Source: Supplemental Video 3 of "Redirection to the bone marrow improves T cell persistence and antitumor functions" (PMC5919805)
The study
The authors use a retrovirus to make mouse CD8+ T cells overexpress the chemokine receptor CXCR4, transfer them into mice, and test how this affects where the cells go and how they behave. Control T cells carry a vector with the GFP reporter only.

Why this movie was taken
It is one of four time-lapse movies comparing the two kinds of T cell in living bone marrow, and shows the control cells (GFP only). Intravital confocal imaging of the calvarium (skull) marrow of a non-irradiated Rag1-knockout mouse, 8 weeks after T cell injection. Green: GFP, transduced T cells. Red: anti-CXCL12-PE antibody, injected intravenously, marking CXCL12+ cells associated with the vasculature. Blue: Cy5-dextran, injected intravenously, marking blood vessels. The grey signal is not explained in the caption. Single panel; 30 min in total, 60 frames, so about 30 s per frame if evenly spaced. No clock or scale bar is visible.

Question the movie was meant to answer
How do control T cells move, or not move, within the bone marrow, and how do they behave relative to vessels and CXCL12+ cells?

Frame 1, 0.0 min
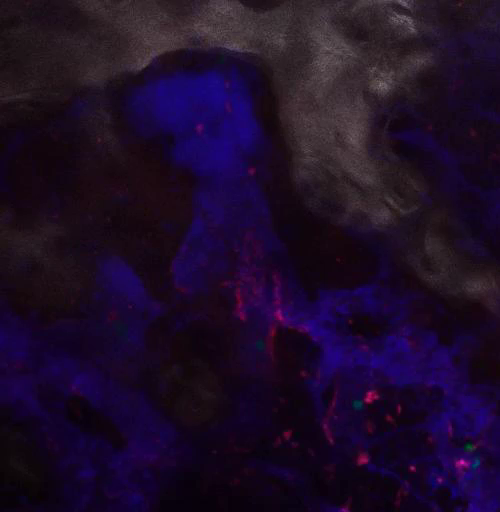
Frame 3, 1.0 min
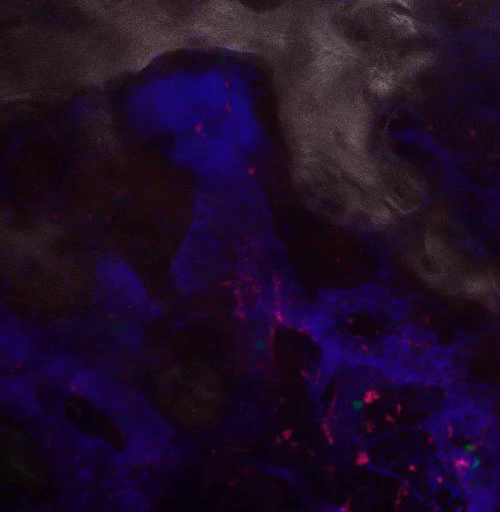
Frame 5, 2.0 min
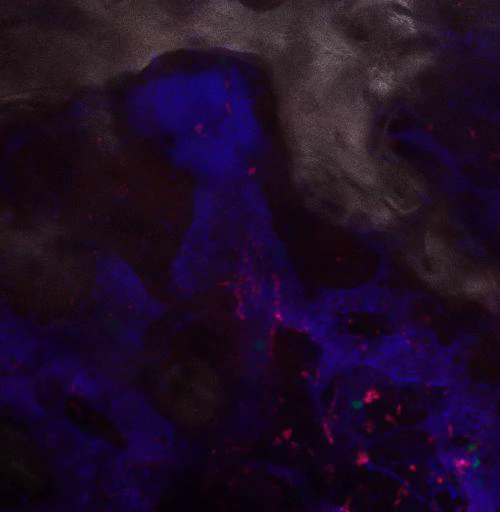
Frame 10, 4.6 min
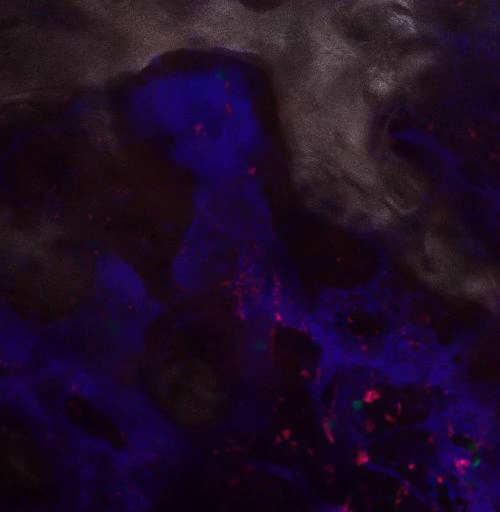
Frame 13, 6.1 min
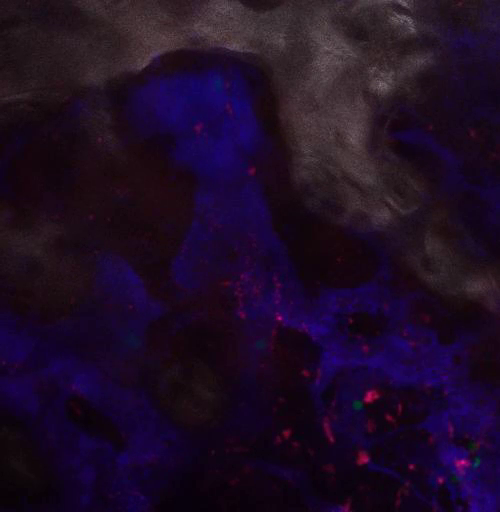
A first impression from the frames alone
Control cells either hold for the whole movie or crawl many cell widths in the same small region. Seen: the cell beside the CXCL12+ cluster and both cells of the pair keep their neighbours for 30 min, while the roamer and the bright cell cross the same region within minutes. Held bodies are compact; crawlers draw out, branch and trail tails. The movie gives little sign of one continuous speed distribution, although the roamer and the bone-side cell do pause or switch. Inference: two migratory states (for example adhered memory and searching cells) at normal CXCR4 levels, or adhesion sites that trap some cells. The companion movies should then be compared by fraction held and pause duration, not only mean speed.

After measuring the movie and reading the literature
Some marrow T cells stay, others crawl
In this half-hour recording of living skull marrow, four labelled bodies stay put and two T cells crawl many cell widths, as the paper already plots for its control cells, but the movie cannot tell two fixed kinds of cell from one kind that stops and goes.

T cells that settle in marrow may recirculate and search or rest in niches; how much of each occurs is an old dispute. The reader saw both in control cells and proposed two migratory states. The decisive tests, hours of 3D tracking with markers in several mice, cannot be run on these files.

The contrast is real. The field does not drift. Of seven green tracks, four keep their place for 60 frames, at 0.15-0.43 px per frame over two-minute windows, about as little as fixed stroma; two, the roamer and the bright cell, crawl at 5.1 and 3.8 px per frame across about 80 px; one comes into view, creeps and holds. Two details fail. The lower pair body is a lengthening crescent, not compact. The upper one fades early to an olive remnant, so one or both may be debris or engulfed GFP (inference).

Whether these are two states is open, and the measurements disagree. For the reader: none of the four held bodies starts to crawl; none of 13 control tracks in two movies has an intermediate mean speed, against 11 of 36 CXCR4 tracks (p=0.024, not independent); and a two-Gaussian fit to the paper's 16 control velocities is weakly better. Strict switching is found in only 1 of 13 control tracks after one merging error is removed. Against: that one cell, in Video 4, lingers and changes shape around a CXCL12+ cluster and then leaves; the arriving cell here slows and stops, though entry into focus may contribute; Silverman's test finds no second mode; and the paper's control arrest coefficients fill the range from about 0.23 to 1.0. Held and crawling bodies occur in all four movies, so the pattern is not peculiar to normal CXCR4.

The paper already measured the behaviour. It scored 'moving or pausing' per cell and plotted it in Fig. 2B for 16 control cells, with a tendency to high arrest; it claims bimodality only for CXCR4 cells. Supplemental Fig. 3 shows only what the CXCL12 antibody marks.

Elsewhere, CD8 T cells are reviewed as constantly crawling in skull marrow, T cell speed there varies and falls with low oxygen, and marrow plasma cells show a well-counted sessile/motile split.

Best account: stop-and-go motility with long pauses, sampled briefly (about 60%, inferred). Two stable classes remain possible (about 20%). Cause and adhesion are untested. The description is sound but low in interest.

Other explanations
1. Two stable classes (adhered/resident versus searching). For: gap in mean speed in 13 of 13 control tracks; digitised Fig. 2C velocities (16 cells) prefer two Gaussians (BIC 59.9 against 64.2, bootstrap p=0.02), as do arrest coefficients by BIC (0.2 against 6.2). Against: Silverman's test finds no second mode (p=0.14 velocity, 0.73 arrest coefficient); arrest coefficients fill the middle; no marker. About 20%.
2. Held bodies are mostly not live motile T cells (debris, engulfed GFP, autofluorescence). For: fading olive upper body and crescent; static yellow bodies in Video 1. Against: cluster cell has little red (G30, R7) and a size like the roamer's (area 113 against 119). About 12% for all; about 50% for at least one of the pair.
3. Adhesion sites trap cells. 1 clear held body and the pair lie beside red clusters, but 1 held and 1 arrested cell lie in vessels without one; too few to test. About 7% as the main cause of a lasting split; overlaps with the preferred account.
4. Drift, frozen frames or compression. Others crawl in the same frames, drift <=0.1 px, every frame differs. About 1%.

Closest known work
Nearest: PMC5919805, the source (opened): same cells; plots arrest coefficient and velocity per control cell. Left as new: only the suggestion that controls too form two classes, which is untested.
PMC4754413 (opened): review; states that CD8 T cells 'constantly crawled' in mouse skull marrow in earlier intravital work, and discusses motile versus resident cells. No hold-or-crawl split in the passages read.
PMC6423744 (opened): T cells in calvarial marrow at 26 s per frame, mean 5.2 um/min in healthy marrow, broad speeds, slower in low oxygen; many stalled T cells in lung tumour cores resume on oxygen. Endogenous T cells.
PMC11466647 (opened): marrow plasma cells have bimodal displacement rates (62% sessile, 38% motile, n=176). Same kind of result, different cell.
PMC5947123, PMC6563480, PMC4814761 (opened): resident, resting marrow memory T cells; no hold-or-crawl tracking in the passages read.
PMC5735140 (opened): femoral marrow imaging; sessile plasma cells and vessels, not T cell motility.

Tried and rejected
First tracker caught bone texture and red bleed-through and lost the bright cell; replaced by a green-dominant mask with filters. A check gave no output. Patch centroids mis-tracked the pair. My earlier claim that switching in this movie refutes two states was withdrawn: the run test finds no unambiguous switcher among its 7 tracks. The same test labels 7 of 19 and 6 of 17 CXCR4 tracks as both slow and fast, so it can find switching, though track merging inflates it.

